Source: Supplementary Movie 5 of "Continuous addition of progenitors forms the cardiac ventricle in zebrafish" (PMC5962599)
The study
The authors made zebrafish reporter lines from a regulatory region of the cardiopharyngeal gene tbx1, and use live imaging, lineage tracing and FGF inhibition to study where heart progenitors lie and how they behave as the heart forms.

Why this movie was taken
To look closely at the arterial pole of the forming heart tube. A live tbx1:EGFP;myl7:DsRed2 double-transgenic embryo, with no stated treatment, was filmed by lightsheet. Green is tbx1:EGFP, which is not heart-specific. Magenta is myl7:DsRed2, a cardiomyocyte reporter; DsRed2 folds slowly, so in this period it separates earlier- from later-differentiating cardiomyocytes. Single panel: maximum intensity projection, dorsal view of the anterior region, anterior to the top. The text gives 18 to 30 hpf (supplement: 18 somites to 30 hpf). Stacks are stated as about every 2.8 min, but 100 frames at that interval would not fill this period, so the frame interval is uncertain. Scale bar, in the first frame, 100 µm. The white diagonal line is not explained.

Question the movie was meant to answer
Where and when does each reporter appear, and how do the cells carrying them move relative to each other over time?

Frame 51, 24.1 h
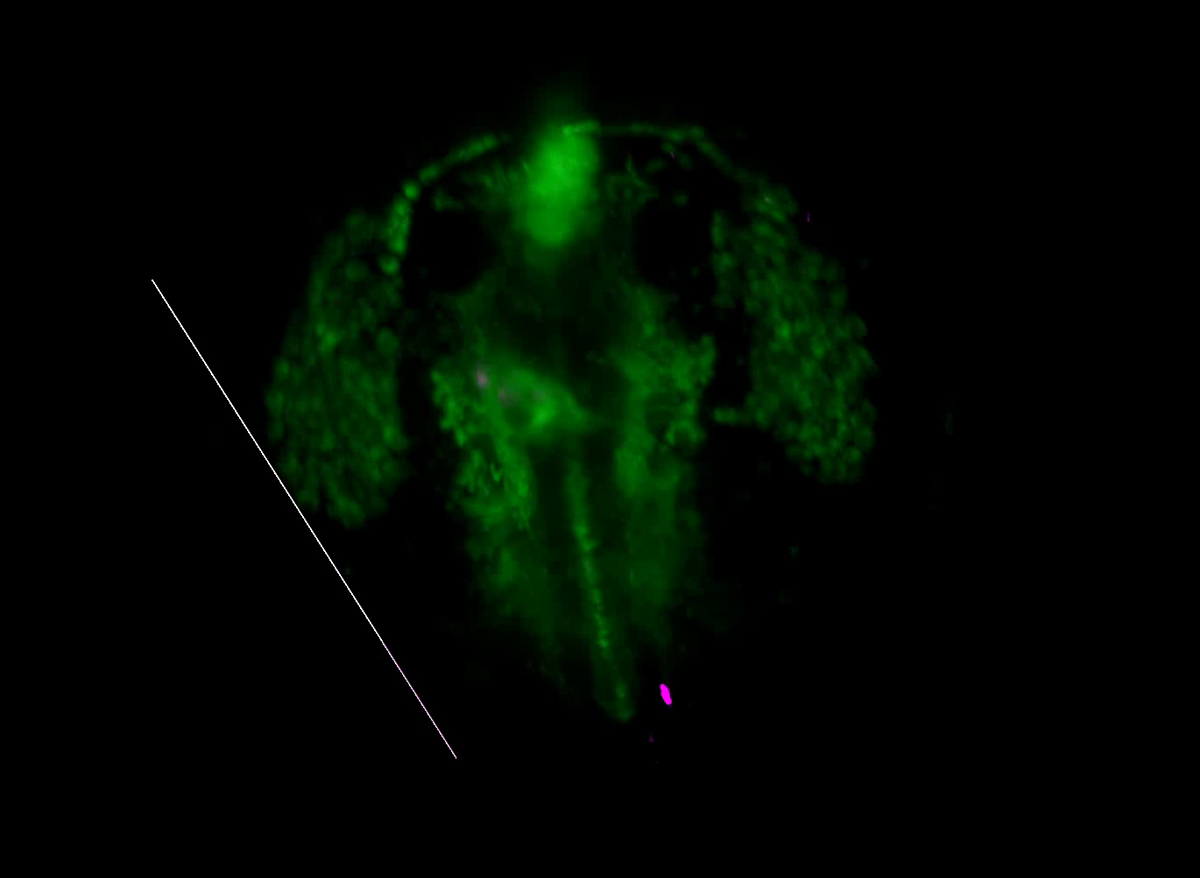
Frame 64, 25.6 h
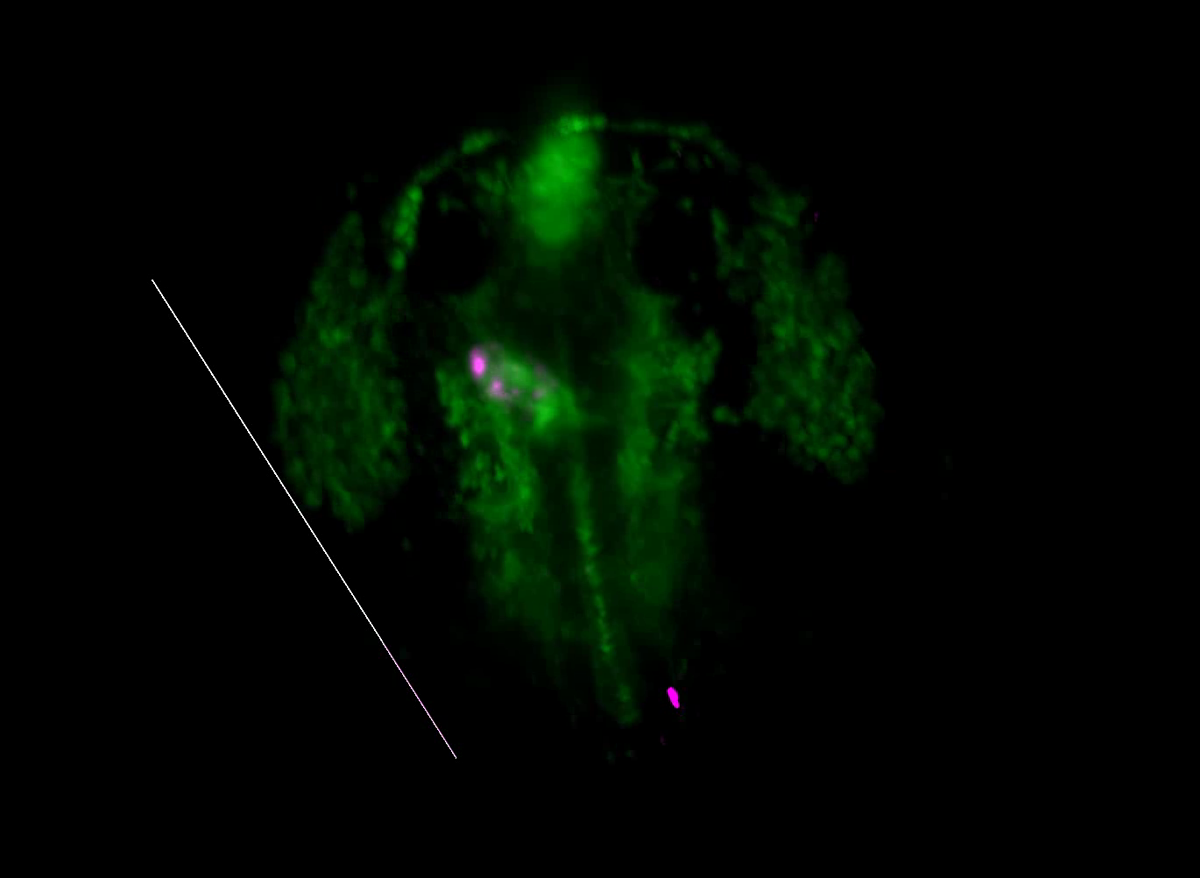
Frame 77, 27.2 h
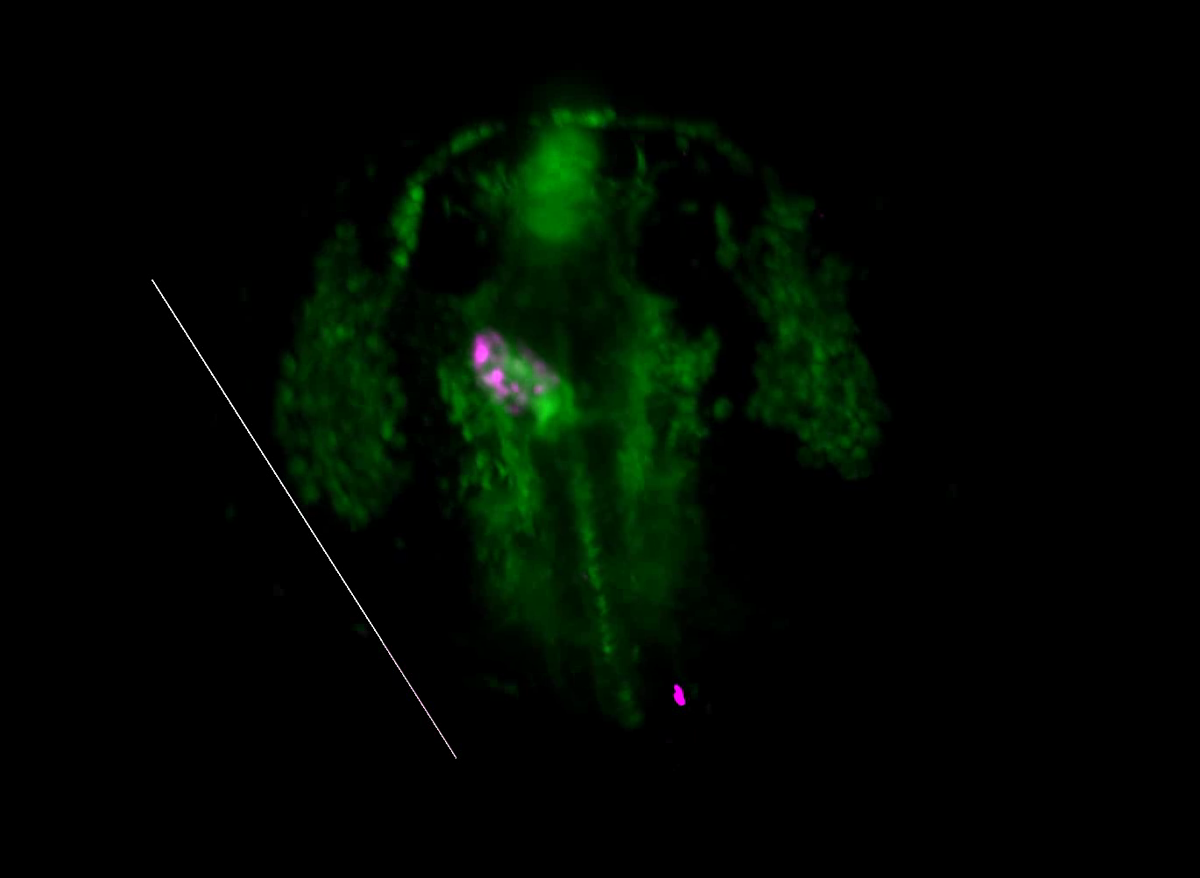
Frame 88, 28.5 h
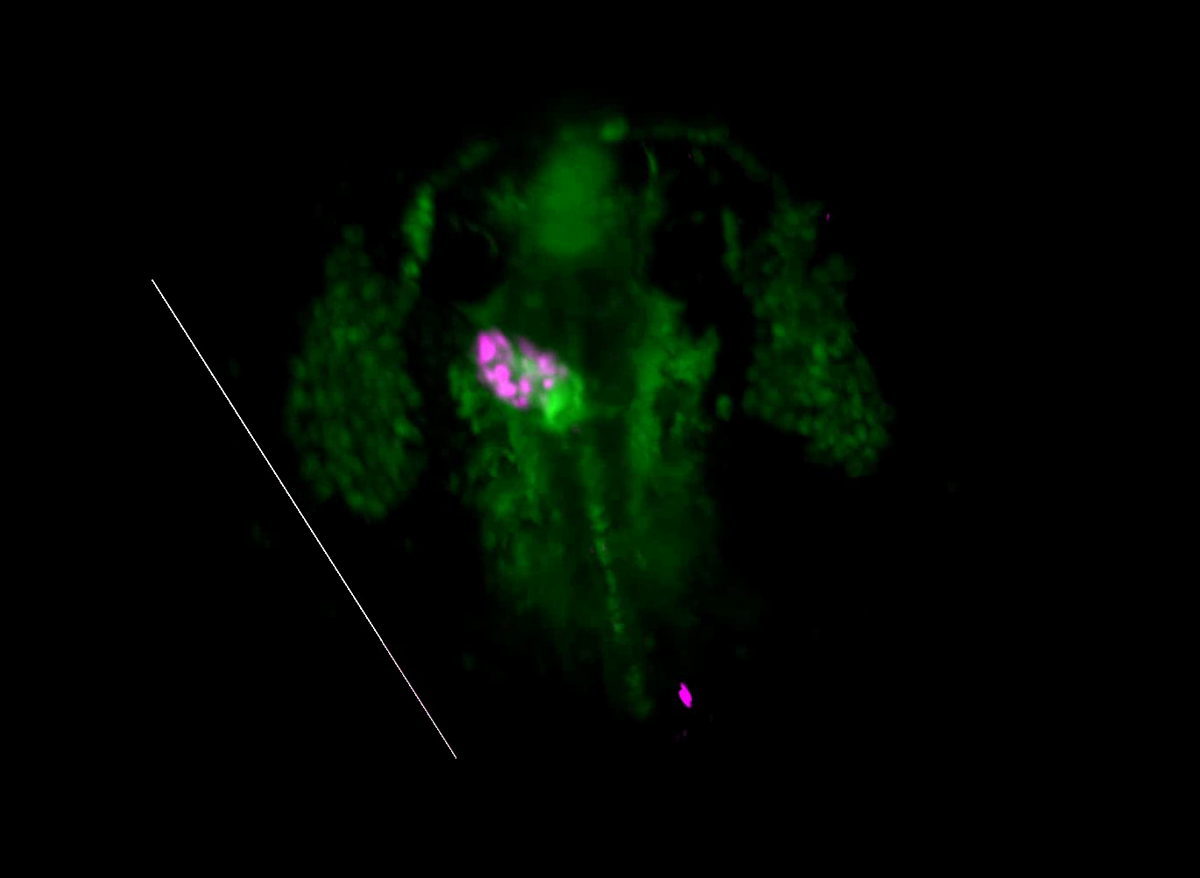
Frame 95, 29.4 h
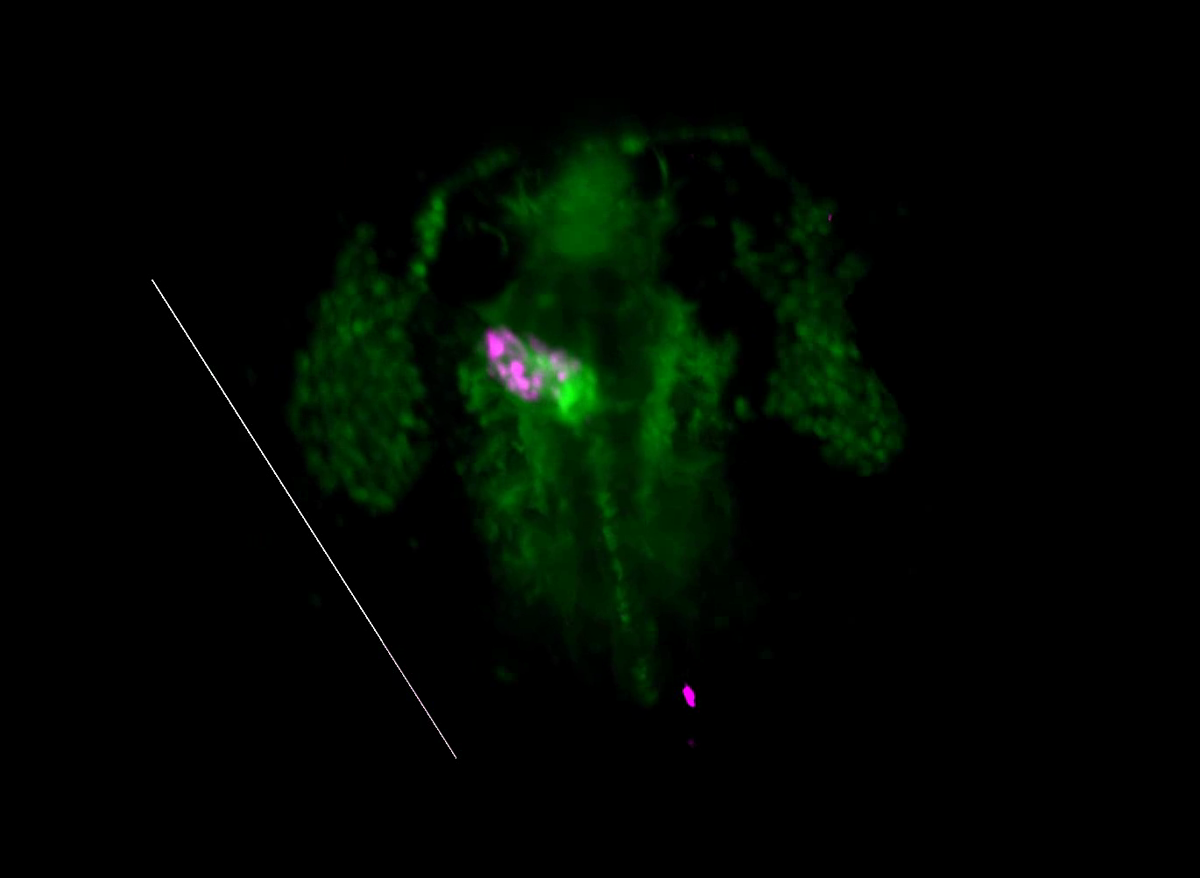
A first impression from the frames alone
Arterial-pole EGFP rises while tbx1:EGFP elsewhere is level or falling. Seen: the cap becomes the brightest EGFP structure in the embryo by about 28 h. Over the same period the anterior midline mass fades strongly, the hatching-gland-like sheets fade, and the bands do not gain. A global change in gain or reporter stability therefore does not explain it. Known: the arterial pole receives later-differentiating cells. Inference: reporter-positive progenitors are packing together at the pole, or cells already there are increasing tbx1 enhancer activity as they arrive. The second would mean the enhancer is induced locally at the pole rather than merely inherited. Compaction, or tissue tilting into the viewing axis, could also raise a maximum projection.

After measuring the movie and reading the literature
Heart-tube outlet brightens as other tissues fade
In the one embryo filmed, a green patch at the outgoing end of the young heart tube becomes about 1.8 times brighter while six measured tissues outside the heart stay level or fade, but the flattened movie cannot show whether cells gather there, make more green protein, or become easier to see.

What this movie cannot test comes first: cell number, EGFP per cell and tissue depth are lost in a maximum projection, and no other opened movie is a replicate (0 of 3). The cause of the brightening is therefore untested; only the brightening is shown, in one embryo.

As the heart tube leaves the midline, its arterial end still holds green (tbx1:EGFP) cells without the muscle reporter. Tracking this cap, the smoothed peak rises from 132 (frames 43-46) to 244 (frames 93-95), with slight saturation from frame 88. With drift corrected, 5 of 6 tissues outside the heart fall: the midline mass by 48%, axial stripe 29%, left band 21%, and the two sheets 13% and 10%. The right band is level. A fixed box had exaggerated the left band's loss. The cap overtakes the mass near frame 64, nominally 25.6 h, earlier than the reader's 28 h.

Opposite trends exclude global gain. Magenta does not leak into displayed green. Immature green DsRed2 is unlikely, because the pole is bright with anti-GFP in hearts without DsRed2 (Fig. 4f,g). The rise survives blurring at 20 pixels (1.63-fold), so in-plane refocusing alone is not enough.

Several measurements complicate the reading. Summed green rises 1.86-fold within 10 pixels but 1.40-fold within 60, so part may be concentration of existing signal. Cap sharpness rises while the band's does not, so tilt or thinner overlying tissue may contribute. Green along the tube also holds or rises, 89 to 107 and 61 to 90 at two offsets, so the contrast is heart against non-heart, steepest at the cap, and not strictly a pole event.

Progenitors accumulating and crowding at the pole, with EGFP persisting, remains the likeliest account (about 50%, inferred). The paper reports a tbx1-positive sheath and continuous addition there, yet also places most ventricular progenitors in the cone by 22 hpf. Local induction of the tbx1 element is not excluded. Against it, EGFP is stable, endogenous tbx1 mRNA was not significantly detected in the heart, and this is line IV, with line-specific notochord signal.

Supplementary Fig. 4A-C shows the same cap at 24, 28 and 30 hpf, visibly brightening against the bands, without comment or plot in the passages read. Movie 6 shows a similar direction later, confounded by looping. Related papers report progenitor markers and cell addition at this pole. What is left as new is a one-embryo intensity curve: real, but modest.

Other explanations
1. More EGFP per cell (enhancer rise, or build-up of stable EGFP at steady transcription), about 25%. FOR: wide-circle gain; tube green holds or rises while 5 of 6 outside tissues fall, fitting a heart-wide reporter rise better than a pole-only one. AGAINST: no per-cell value; no significant endogenous tbx1 mRNA detected in the heart, and reporter dynamics stated to differ from the gene; line IV shows notochord expression absent from line I, so a true rise could be line-specific.
2. Optical change (tilt into the viewing axis, less overlying tissue, better focus), about 20%. FOR: cap sharpness 4.6->7.2 with the band constant; cap changes shape; tube also brightens. AGAINST: the rise survives sigma-20-px blur, x1.63, so in-plane sharpening alone is not enough. Tilt and reduced absorption remain untested.
3. Green immature DsRed2, below 5%. FOR: DsRed2 matures slowly, via a weak green form (established knowledge). AGAINST: pole is anti-GFP-bright without DsRed2 at 26 hpf (Fig. 4f,g); in frame 94 green is highest where red is low (R 10-40: G 168; R>140: G 110-116).
4. Global gain or bleaching, below 2%: opposite trends in the same frames.

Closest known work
Nearest: PMC5962599 (source, opened): same movie, same cap, continuous addition. Left as new: only the intensity time course against other tissues in one embryo. PMC7819464 (opened, keyword passages): Nkx2.5 and ltbp3 at the zebrafish arterial pole, and cell addition there; no tbx1 reporter intensity over time. PMC13195751 (opened, keyword passages): addition to the pole after 26 hpf by photoconversion, with an ltbp3+ progenitor pool; no tbx1 reporter kinetics. PMC5247716, PMC11535409, PMC5379109: search abstracts only, not opened. PMC3676967 (Tbx1 in zebrafish second heart field proliferation) could not be opened.

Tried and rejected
Fixed boxes: replaced by a tracked cap and registered tissues, because drift inflated the left band's loss. 'Every other green tissue fades': rejected, the right band is level and the tube does not fall. Movie 3 as a replicate: too early and display-saturated. Magenta leakage: rejected by the debris control. In-plane refocusing as sole cause: rejected by the blur test. Frame 96 excluded from final group means. The nominal clock conflicts with the stated 2.8 min interval, so no hourly rates are given.

